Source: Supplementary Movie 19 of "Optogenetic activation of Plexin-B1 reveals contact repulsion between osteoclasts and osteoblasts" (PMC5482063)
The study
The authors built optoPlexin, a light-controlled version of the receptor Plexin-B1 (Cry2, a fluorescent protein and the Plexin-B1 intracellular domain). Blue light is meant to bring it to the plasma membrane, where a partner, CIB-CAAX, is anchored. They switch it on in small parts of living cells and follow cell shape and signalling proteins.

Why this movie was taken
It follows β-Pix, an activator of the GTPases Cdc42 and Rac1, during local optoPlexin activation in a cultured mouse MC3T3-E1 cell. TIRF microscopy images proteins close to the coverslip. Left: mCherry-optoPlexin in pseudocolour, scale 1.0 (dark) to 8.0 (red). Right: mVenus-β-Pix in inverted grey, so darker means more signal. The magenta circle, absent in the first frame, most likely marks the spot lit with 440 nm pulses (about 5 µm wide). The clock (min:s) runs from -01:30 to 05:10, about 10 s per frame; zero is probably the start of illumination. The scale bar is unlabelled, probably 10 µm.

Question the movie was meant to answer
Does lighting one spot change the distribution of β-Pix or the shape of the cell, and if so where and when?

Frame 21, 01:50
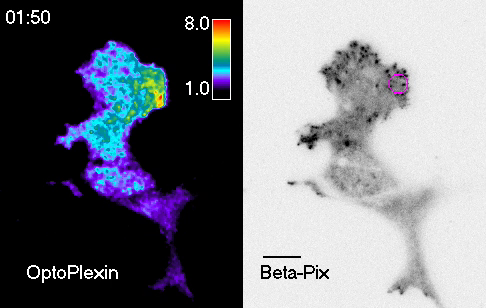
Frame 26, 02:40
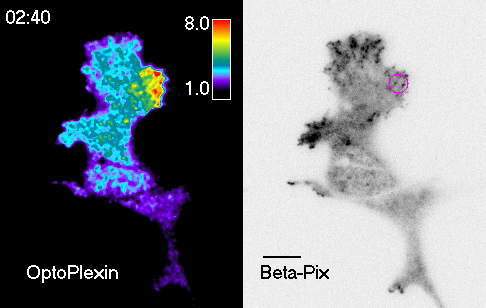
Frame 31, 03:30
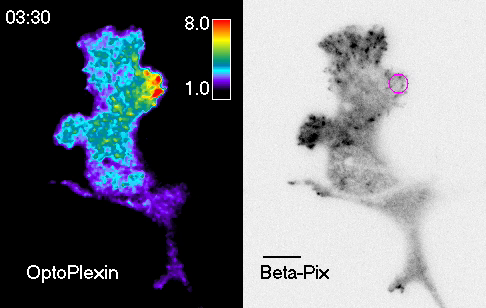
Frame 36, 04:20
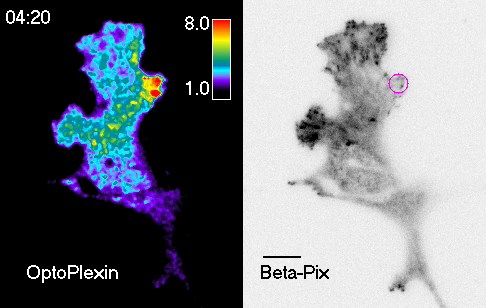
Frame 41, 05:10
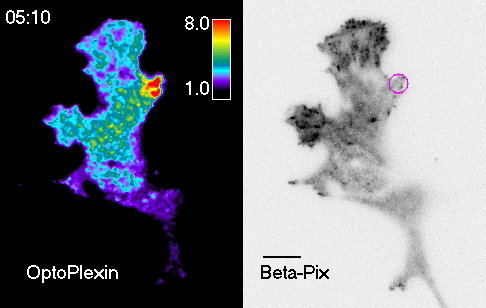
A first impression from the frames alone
The cell retracts least where optoPlexin is densest. Seen: the bay-facing corner, an early optoPlexin peak, withdraws first. From about 02:10 the lobe then narrows from both sides into a knob, while its tip, which carries the highest optoPlexin, slips by less than 1 µm and holds to 05:10. β-Pix is low in this persistent tip. Local plexin density therefore does not predict edge displacement. Inference: plexin may raise tension along the lobe's sides while strong adhesions that have lost β-Pix anchor the tip, or very dense plexin or Cry2 clusters may signal less per molecule. Retraction could also depend on the gradient of plexin rather than its level. Known from other work: RhoA and myosin strengthen mature adhesions, which tend to lose β-Pix.

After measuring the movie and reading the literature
Lit lobe narrows while its tip lags
In three of three measured cells carrying the working light-activated receptor, the sides of the lit lobe drew in before or more than its tip for a few minutes, but the movies do not show that the edge is spared where the receptor is densest.

What fails comes first. The proposed link between dense optoPlexin and little retraction appears inside the lobe in 1 of 3 wild-type cells, in one early window. No test of force, RhoA or a moved light spot is possible here.

The shape change is real. Between 01:50 and 05:10 the tip of the lit lobe slips a median 0.58 µm while its flanks withdraw 1.43 and 1.70 µm. Two other wild-type cells show a lag too. In the paxillin cell the tip moved out 1.47 µm while the flanks lost 0.52; in Movie 11 the tip lost 0.74 and the flanks 1.93. The lag does not last: the Movie 11 tip later withdraws about 14 µm, and by the late window tip and flank move alike in the paxillin cell. One of the Movie 11 windows shows no lag.

Density does not explain it. In this cell at 01:50 the densest edge was the bay-side flank, which then retracted most. From 01:00 to 05:10 denser edges withdrew more (rho -0.79), though a different sampling disc turns the sign weakly positive after 01:50. In the paxillin cell the relation is +0.71 early and -0.47 late; in Movie 11 there is none within the lobe, although a wider zone gave +0.45. In both of those cells tip and flank carried nearly equal optoPlexin when the flanks began to give way. The RhoA-defective delPBD receptor also gives correlations, and its tip outruns its flank without any retraction.

Nor is anchoring shown. The paper reports more paxillin around lit sites on average, but in the one cell imaged paxillin was weaker at the tip than on the flanks and hardly tracked edge movement. β-Pix fell to the same level in the spot and in the lobe around it, so it does not single out the tip. In this movie only, the spot covers the tip, so membrane that stays keeps being lit; by the end 89 pixels are at the top of the scale.

The source paper shows this knob and calls it retraction. Its supplements average over a 50 µm circle or show examples. The nearest outside result, a concentration switch with optoPRG, compares cells. What remains is a modest description: in 3 of 3 measured wild-type cells the flanks of the lit lobe gave way ahead of the tip. The cause is untested; continuing or recent protrusion at the tip is a likely contributor.

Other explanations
1. Adhesions anchor the tip. FOR: the paper finds more paxillin after local activation (n=10 cells, area average), and S20 spikes bear plaques. AGAINST: in S20 paxillin is weaker at the tip than on the flank (90 against 150 at frame 22), and its correlation with displacement inside the lobe runs from -0.40 to +0.16. Not imaged in S19. About 25%, reduced after the test.
2. Continuing or recent protrusion: the tip keeps pushing, and flanks lose newly gained area. FOR: S19 lobe area within 8 µm went 85, 124, 92 µm² at frames 1, 17, 41; the S20 tip extends during flank loss; the delPBD tip also outruns its flank. AGAINST: S19 ends as a knob rather than its former wedge. About 45% as a contributor.
3. Very dense plexin or Cry2 clusters signal less, or recruited GEF favours protrusion as with optoPRG. FOR: early S20 correlation. AGAINST: S19 -0.79, S11 null, late S20 reversed; β-Pix falls in the S19 knob. About 6%.
4. Retraction follows the plexin gradient. Not separated. About 10%.
5. Display. Saturation spoils late density ranking in S19, but not edge positions; less than 5% for the shape change.
Percentages overlap because causes can add.

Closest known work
PMC5482063 (source, opened) is nearest: same cell, local retraction, β-Pix loss, paxillin gain, RhoA/ROCK need. Left over as new: only the tip-versus-flank timing in 3 cells, cause unknown.
PMC12113259 (opened, passages): local optoPRG gives retraction at low and protrusion at high basal GEF concentration. Shared pathway; compares cells, not positions in one lobe.
PMC5309899 (opened, passages): CRY2/CIBN ARHGEF11 raises traction and moves the edge; raised contractility did not systematically change focal adhesions. No tip-versus-flank comparison in the passages read.
PMC7842913, PMC7842960 (not opened, abstract openings only): Rho contraction with failed rear detachment after bacterial effector BepC.
PMC3726642 (not opened, abstract opening only): myosin II and adhesion maturation.

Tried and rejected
My first draft favoured adhesion anchoring and a relighting confound for the whole effect. Measuring S20 and S11 weakened both: paxillin is lower at the S20 tip, and those tips lie outside the spot. β-Pix as a tip marker was rejected. Wide-zone correlations in S11 and S20 included edges outside the lobe, so a lobe box, circular shifts and removal of distance to the spot were used. S13 gives negative correlations early (-0.78, p 0.00, frames 16-25) without Rho signalling, so density-displacement correlations arise without it. Two earlier scripts failed; no values from them are used. The boxes and the farthest-fifth definition of tip were my choices, and about 20 windows were tested without correction.

